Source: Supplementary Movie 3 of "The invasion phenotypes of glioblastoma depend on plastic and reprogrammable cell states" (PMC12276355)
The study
The authors use patient-derived human glioblastoma cell cultures, grafted into mice, mouse brain slices and zebrafish embryos, to ask how tumour cell state and selected genes, including ANXA1, relate to the route by which the cells invade the brain.

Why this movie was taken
It is one of a set of live recordings comparing cell cultures and ANXA1 manipulations in zebrafish. This one shows U3180MG cells, with no ANXA1 change listed. Cells expressing GFP (green) were injected at 1 day post fertilization into pigmentless Casper embryos carrying kdrl:mCherry, which labels the vasculature (apparently the grey channel here; the colour key is not stated). The filmed region is the embryonic brain, in a single panel. The methods describe 24 h confocal time-lapses taken at 24 h post injection; the frame interval, any projection and the scale are not stated, and no clock or scale bar is visible in the first and last frames.

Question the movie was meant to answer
How do the tumour cells move and change over time, and how are they positioned relative to the blood vessels?

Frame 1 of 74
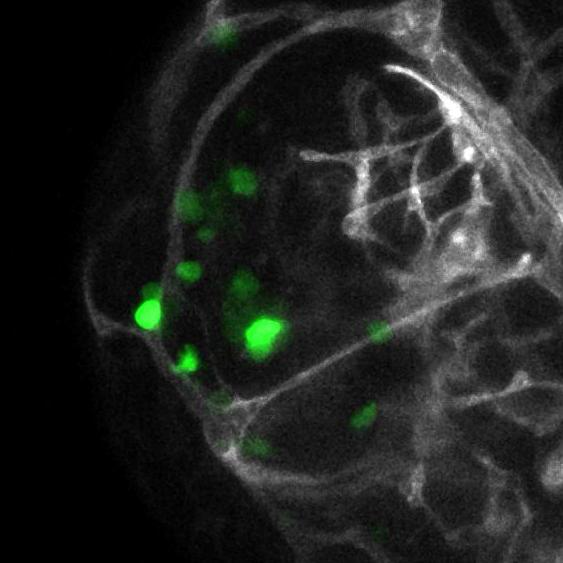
Patient-derived human glioblastoma cells are sharing a living zebrafish brain with a vascular network that is itself still being built. GFP marks the U3180MG cells, and kdrl:mCherry, apparently the other channel, marks the endothelium. At about two days post fertilization, known from other work, vessels over the brain surface send angiogenic sprouts inward that join into the first intracerebral network. Glioblastoma cells can invade by gripping and following such vessels, or diffusely through the neural tissue; the recording asks which of these U3180MG cells do, with no ANXA1 change listed.

A day after injection the cells are scattered, singly or in small groups, mostly in a sparsely vascularized part of the brain. Most are rounded or compact, without obvious long processes, so a committed migratory shape is not yet evident. Several lie against the long vessels bordering this region, while the largest, brightest group sits away from any clear vessel. Overlap may reflect depth rather than contact, and faint cells may be out of focus.

The endothelium has formed a branched mesh deeper in the brain, free of tumour cells. Its tapering, apparently blind-ended branches are probably sprouts still extending, so vessels may come to the tumour cells as well as the reverse.

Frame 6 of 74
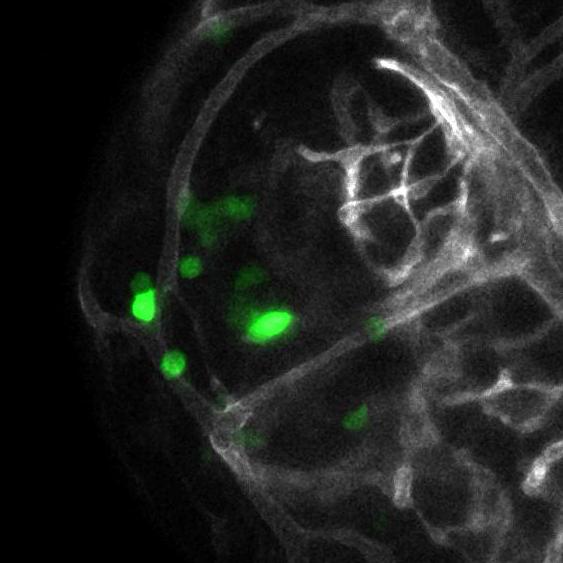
Most tumour cells are remodelling their shape more than travelling, and neighbours behave differently. The brightest group changes from a compact mass to a smooth ellipse, mostly early in the interval, then swings its long axis and shifts slightly deeper into the brain, away from the bordering vessel. That probably reflects polarization by actomyosin, although rearrangement of several adjoining cells would look similar. Meanwhile an irregular cell beside the bordering vessel loses its projections, rounds into a sphere and stays over the vessel. It may have released its grip or be rounding for mitosis; no division is seen. The fainter cells further along this vessel spread into a connected patch, and the inner one is the exception that already migrates: it moves about one cell diameter toward the vessel junction, parallel to the vessel, while the vessels themselves do not shift that way.

The endothelial mesh keeps its layout. Its deeper loop looks more complete, through vessel growth or a focus change, but the main blind-ended branches do not clearly lengthen, so active sprouting remains unconfirmed. The shared sideways shift of cells and vessels is tissue drift, not migration.

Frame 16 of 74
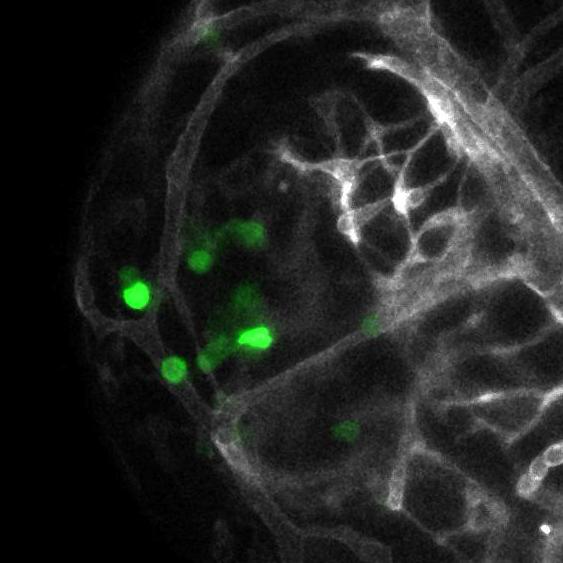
The brightest tumour group now reaches back toward the vasculature, reversing its earlier shift away. A dimmer lobe emerges from its vessel-facing side about midway through the interval, then lengthens into a strand whose rounded end lies against or over the thin vessel branch, while the bright body becomes smaller and angular. This could be a protrusion, but the sharp difference in GFP level suggests a dimmer neighbour crawling out of the group. Either way, contact with the endothelium is not proven.

Other cells take their own routes. The fainter patch withdraws from the bordering vessel, and its inner cell keeps travelling inside the tissue, parallel to that vessel and about one more cell diameter nearer the junction. Proximity to a vessel does not hold cells there, but at least one cell advances steadily without touching one. The spherical cell over the vessel neither divides nor respreads, making mitosis less likely.

Sprouting, unconfirmed earlier, now looks active: the endothelial branch nearest the tumour cells lengthens relative to its base and develops a ragged, forked tip, probably a filopodia-bearing tip cell. Nothing shows that the tumour attracts it.

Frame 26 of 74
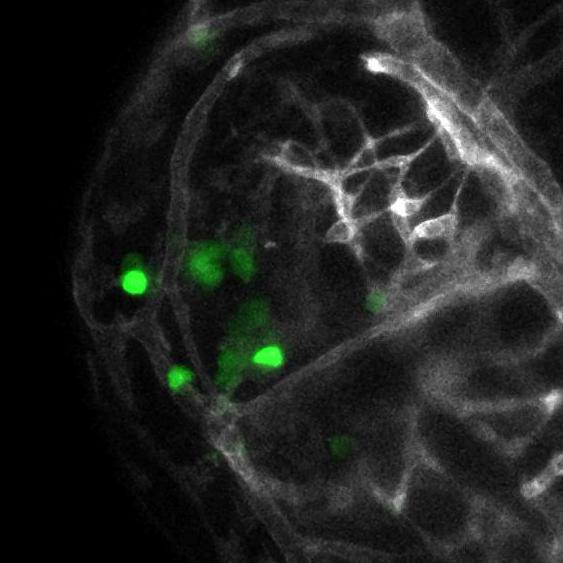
The brightest tumour cell and its dim neighbours are now separating, which favours the earlier idea of a second, dimmer cell over a protrusion. The bright body loses its tapered side, compacts and roughly halves its gap to the oblique vessel, with a dim cell on its deeper side moving along with it. The strand fills out into a broad patch that slides along the thin branch toward the vessel junction. Both end closer to endothelium, by different paths, perhaps vessel-guided, but contact remains unproven at this depth resolution.

The fainter cells further along the bordering vessel draw together: the inner one curves back toward that vessel while still advancing toward the junction, again by about one cell diameter, then elongates beside its neighbour, which spreads. Because the nearby vessel fork shifts the opposite way, tissue drift cannot carry it; this is persistent migration rather than wandering. The rounded cell over the lower bordering vessel becomes slightly angular late on, perhaps starting to respread, and still does not divide.

The endothelial sprout nearest the tumour cells opens its forked tip into a small loop and extends fine processes, whereas the uppermost tip loses its slender extension and blunts. Near the large vessel, one fork of the mesh widens late around a darker core, probably a first lumen. Sprouts are remodelling, not simply advancing; focus may contribute.

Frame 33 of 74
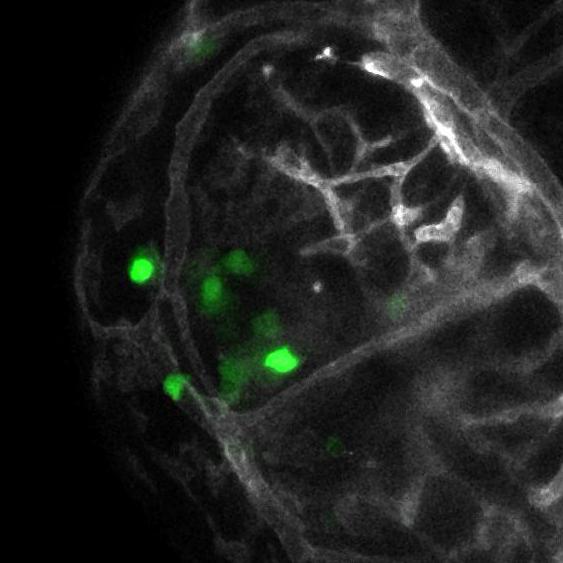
The tumour cells keep making short, individual moves rather than advancing together. The brightest cell edges along the oblique vessel away from the junction, putting out a point on its trailing side before broadening into a polygon with several corners, probably from shifting adhesion and cortical tension. Its dim companions now stand apart as two bodies, one rounded and deeper in the tissue, the other still at the junction. Beside the bordering vessel, the larger faint cell condenses, slips toward the junction and lengthens parallel to the vessel, while its inner neighbour stays nearby. This suits vessel-guided movement without proving contact.

The endothelium begins to open its cords into tubes. The fork below the large vessel and the branches leaving it gain paired walls around a darker core, and by mid-interval the hollowing reaches toward the large vessel, before that last stretch narrows again. Such reversible widening suits a new lumen not yet held open by steady flow, though focus may contribute. A slender new process extends from the deeper mesh toward the tumour-cell area, while a cross-link to the large vessel becomes a stub, perhaps by pruning or by leaving focus. The small loop at the forked tip is lost, leaving fine projections. Isolated mCherry-positive specks could be endothelial fragments, perhaps carried by phagocytes.

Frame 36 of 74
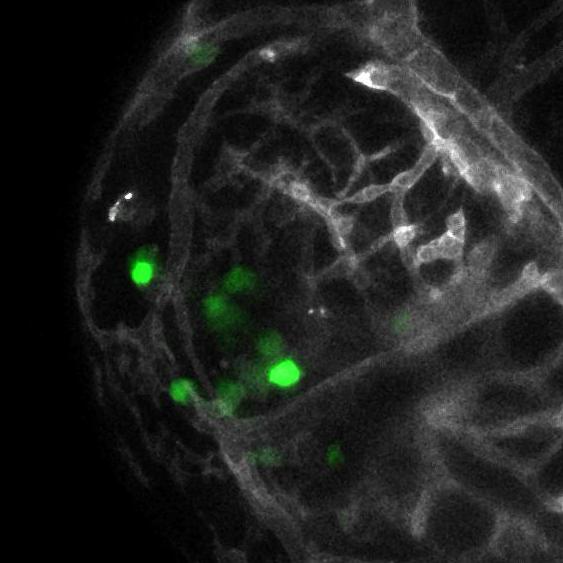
The endothelium reopens and extends its new lumens. In the branch joining the large vessel to the deep mesh, the fork and the arms beyond it already show paired walls around a darker core at the start, while the stretch next to the large vessel is still narrow. That stretch then widens too, until the whole branch looks like a slightly beaded tube reaching the next junction. The large vessel and the short angled segment below it also widen. Joining a hollow fork to its parent vessel would let blood pressure inflate the tube, but flow is not visible and the tissue shifts most strongly here, so a focus change may contribute.

The brightest mCherry-positive speck, if it is one object, travels three to four tumour-cell diameters per frame across the mesh and over or under the bordering vessel, ending near the isolated bright tumour cell. Such rapid travel outside the vessel pattern fits a phagocyte carrying endothelial debris; nothing shows that the tumour cell draws it.

The tumour cells barely travel beyond tissue drift. The brightest retracts its corners and rounds up, the junction cell compacts, and the cell over the lower bordering vessel rounds again, so its respreading was not sustained. A faint cell emerging past the junction may simply have entered focus.

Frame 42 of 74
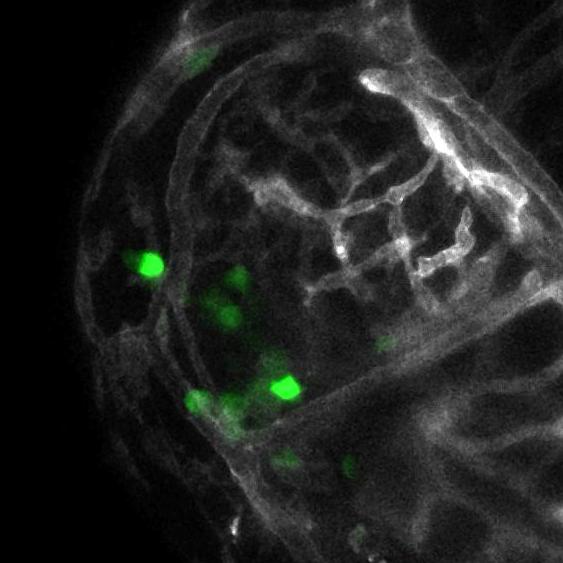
The endothelial debris carrier looks like a patrolling cell rather than one attracted to the tumour. If it is the same object, the bright mCherry-positive speck passes the isolated tumour cell within a frame, skirts the outer tissue and reaches the bordering vessel beyond the junction, then slows. Other specks wander near the mesh, one briefly ring-shaped, as expected if several phagocytes, perhaps microglia or macrophages, hold engulfed endothelium. In slightly older zebrafish larvae, microglia do engulf dying brain endothelial cells (PMC6031709), but no phagocyte marker is present here.

The tumour cells still take short steps. The isolated cell gradually closes its gap to the inner bordering vessel, leaving dimmer GFP behind as a tail or neighbour. The rounded cell over the lower bordering vessel slips toward the junction cell and partly merges with it in outline. The brightest cell becomes spiky late but barely travels, so protrusion does not ensure migration.

The endothelium consolidates: the large vessel's pointed tip rounds off at once, the short angled segment slims, and the deep trunk thickens late. The branch facing the tumour sharpens without clearly lengthening, so focus may contribute.

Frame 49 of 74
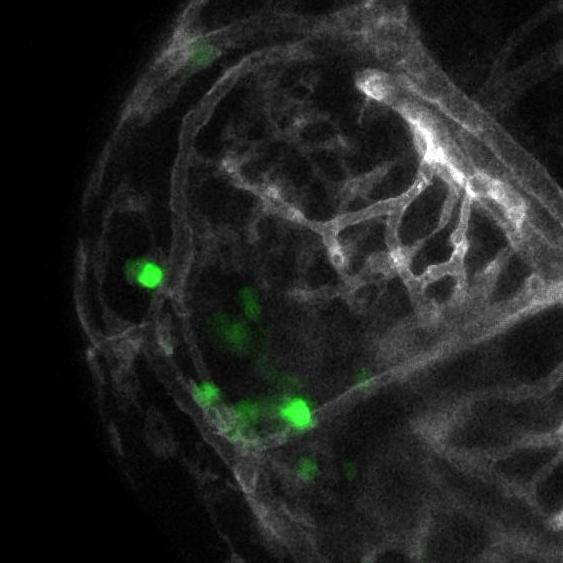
The endothelium is joining separate sprouts into a circuit. The short angled segment, which ended blindly below the large vessel, gains a faint upward strand by mid-interval and then a continuous link to that vessel, with paired walls in places. The neighbouring cross-branch opens into a hollow tube at about the same time. This suits anastomosis followed by lumen opening, although a focal shift probably contributes. It also weakens my pruning reading: that cross-link may only have left the focal plane. The branch facing the tumour fades without advancing, so the mesh is consolidating rather than growing toward the cancer cells.

The brightest tumour cell moves onto the oblique vessel, mostly early, then slows and stays there. A fainter cell further along reaches the same vessel more gradually. The vessel barely shifts, so simple whole-field drift is insufficient, but the inner cells move the same way, so local tissue deformation could carry them all. Vessel guidance and true contact remain unproven.

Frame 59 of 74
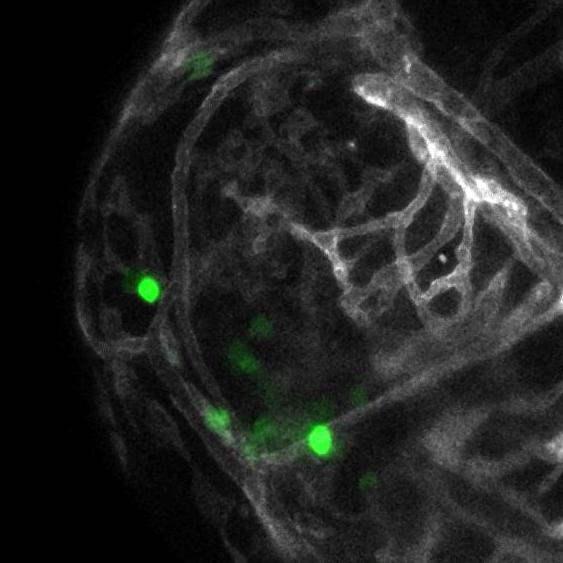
The brightest tumour cell now makes its clearest vessel-associated move. Tissue drift carries cells and vessels together, but this cell slides further along the oblique vessel, leaving the dim patch at the junction behind and closing on the fainter cell ahead, which stays almost fixed on the vessel. That relative motion weakens the passive-deformation explanation. It loses its corners and becomes a smooth oval, perhaps using weak adhesion and cortical contraction rather than long protrusions.

The junction cell lengthens along the bordering vessel and increasingly overlaps an mCherry-positive patch. It could be squeezing along the vessel wall or being wrapped by endothelium; depth overlap remains possible. The two inner cells mostly ride with the tissue, and one of the pair beyond the vessel fades early, by leaving focus or dying.

The endothelial process facing the tumour disappears by mid-interval, while a descending branch joins the lower mesh and a diagonal cross-link opens into a tube. Anastomosis and lumen opening probably continue, though focus may contribute.

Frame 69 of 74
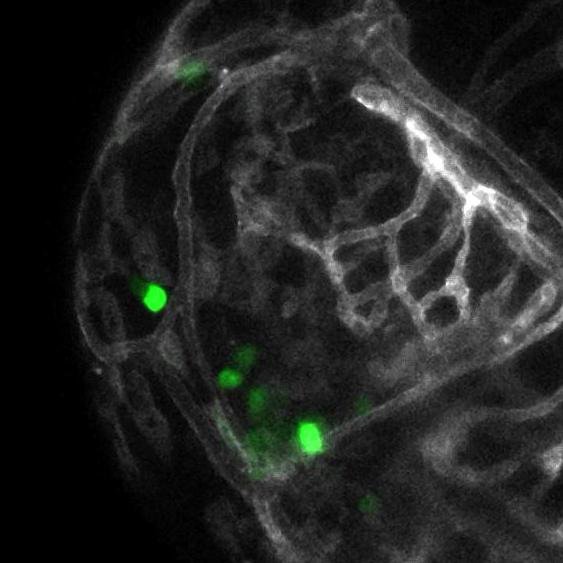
One tumour cell leaves its place over the vessel near the junction. The elongated cell first compacts into a sphere, then moves in two steps of about one cell diameter per frame, first along the bordering vessel away from the junction and then to just inside the inner bordering vessel. Its similar size and brightness from frame to frame make it probably one cell, using a fast, rounded, amoeboid-like movement after losing adhesion. It settles close beside that inner vessel, so it has changed perivascular position without clearly invading deeper tissue. The idea of stable endothelial wrapping weakens, since the mCherry-positive streak stays behind with faint GFP, perhaps from another flattened cell or left-behind material.

The arriving cell briefly touches one of the two inner cells, then separates, so neither forms a lasting cluster. The brightest cell pauses on the oblique vessel and becomes blockier, while its gap to the fainter cell ahead reopens only slightly. Vessel association is therefore changeable rather than a committed track.

The endothelium keeps its established mesh, but the inward-facing branch is less stable: its middle thins to a faint link early, then recovers partly. Thin-walled outlines around its tip become more extensive, perhaps through new connections or a focus change.

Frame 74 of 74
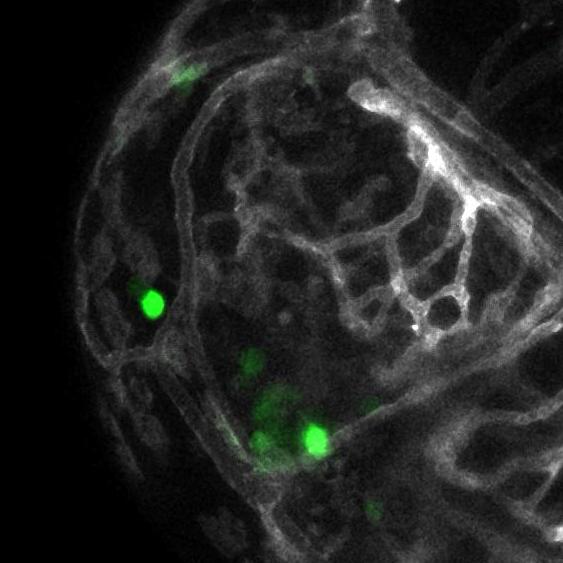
The tumour cells end the recording with local, individual moves. The rounded cell beside the inner bordering vessel slides against one of the inner cells, then shrinks abruptly to a faint speck and cannot be resolved. The specimen shifts over the same frames, so it may have left the focal plane, or died; it cannot be counted as invading the tissue. Nearby, that inner cell persists, while the other blends into a broad, curved patch above the junction, where a compact body brightens against the vessel. The brightest cell stays on the oblique vessel, and the outermost cell flattens along its vessel wall, so vessel association again varies from cell to cell.

The endothelium may be linking the inward-facing mesh to the inner bordering vessel: a thin strand encloses a small avascular gap late on, consistent with anastomosis, though focus could contribute. Deeper links vary in apparent width without a steady trend. A bright mCherry-positive speck lingers by the lower vessel, then jumps to the mesh, fitting a patrolling phagocyte if it is one object, not one drawn to tumour cells.

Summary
Human glioblastoma cells explore a zebrafish brain whose vessels are still being assembled. No clock is shown; if the 74 frames span the planned 24 h, each is about 20 min. At frame 1 the GFP-positive cells are scattered and mostly compact, largely within a sparsely vascularized region. By frame 26 the brightest group has separated into cells of different GFP levels, and fainter inner cells have migrated toward the vessel junction. From frames 42 to 59 the brightest cell reaches the oblique vessel and slides along it, then stays there to frame 74. Other cells remain in the tissue, flatten along vessels or disappear from view, and total GFP falls by roughly 40%. The outermost cell keeps its signal, so uniform bleaching is not enough; loss of cells, or their movement out of focus, probably contributes. Short steps and repeated rounding are common, with no clear division.

Meanwhile the endothelium changes from ragged, sprouting branches to a mesh with tube-like links. Hollow, paired-wall branches first appear around frames 24–30, narrow, reopen by frame 36, and consolidate by frames 59–74. Anastomosis and lumen opening probably drive this, though focus changes contribute.

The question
The movie answers partly. The tumour cells move individually rather than invading as a front. Most change shape and make short steps, but the faint inner cells advance persistently, parallel to the bordering vessel: the rear one goes from about ten to about four cell diameters from the junction. Vessel association is mixed. The isolated bright cell stays within about one and a half cell diameters of a vessel fork throughout; the brightest cell starts away from vessels (frame 1) and settles on or over the oblique vessel (frames 49–74); inner cells remain in the tissue. One rounded cell moves stepwise from over the bordering vessel to just inside it (frames 64–69), then is lost from view. None clearly enters the dense endothelial mesh. Close vessel positioning is clear for some cells; physical contact, guidance and position inside or outside the vessel are not, because depth is unresolved and tissue drifts.

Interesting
First, inner tumour cells approach the vessel junction through most of the movie. Until frame 26 the nearby vessel fork shifts the opposite way, so tissue growth cannot explain the early approach; later it may help. The junction could offer adhesive or chemical cues. The movement is clear, its cause unknown. Three-dimensional tracking against labelled host nuclei would test this.

Second, mCherry-positive specks travel between the mesh and outer tissue, passing the isolated tumour cell at frame 36 without stopping. They could be phagocytes carrying endothelial debris, as microglia do in slightly older larvae (PMC6031709). Confidence is low to moderate; an mpeg1 macrophage/microglia reporter with faster imaging would test it.

Third, GFP overlaps mCherry along vessel walls near the junction (from about frame 42) and at the outermost cell (frames 59–74). Tumour cells may flatten against endothelium, enter vessels, or leave material there. The overlap is visible, but contact is uncertain. High-resolution stacks with membrane markers and a lumen dye would distinguish these, and a human-nuclear marker would identify intact cells.

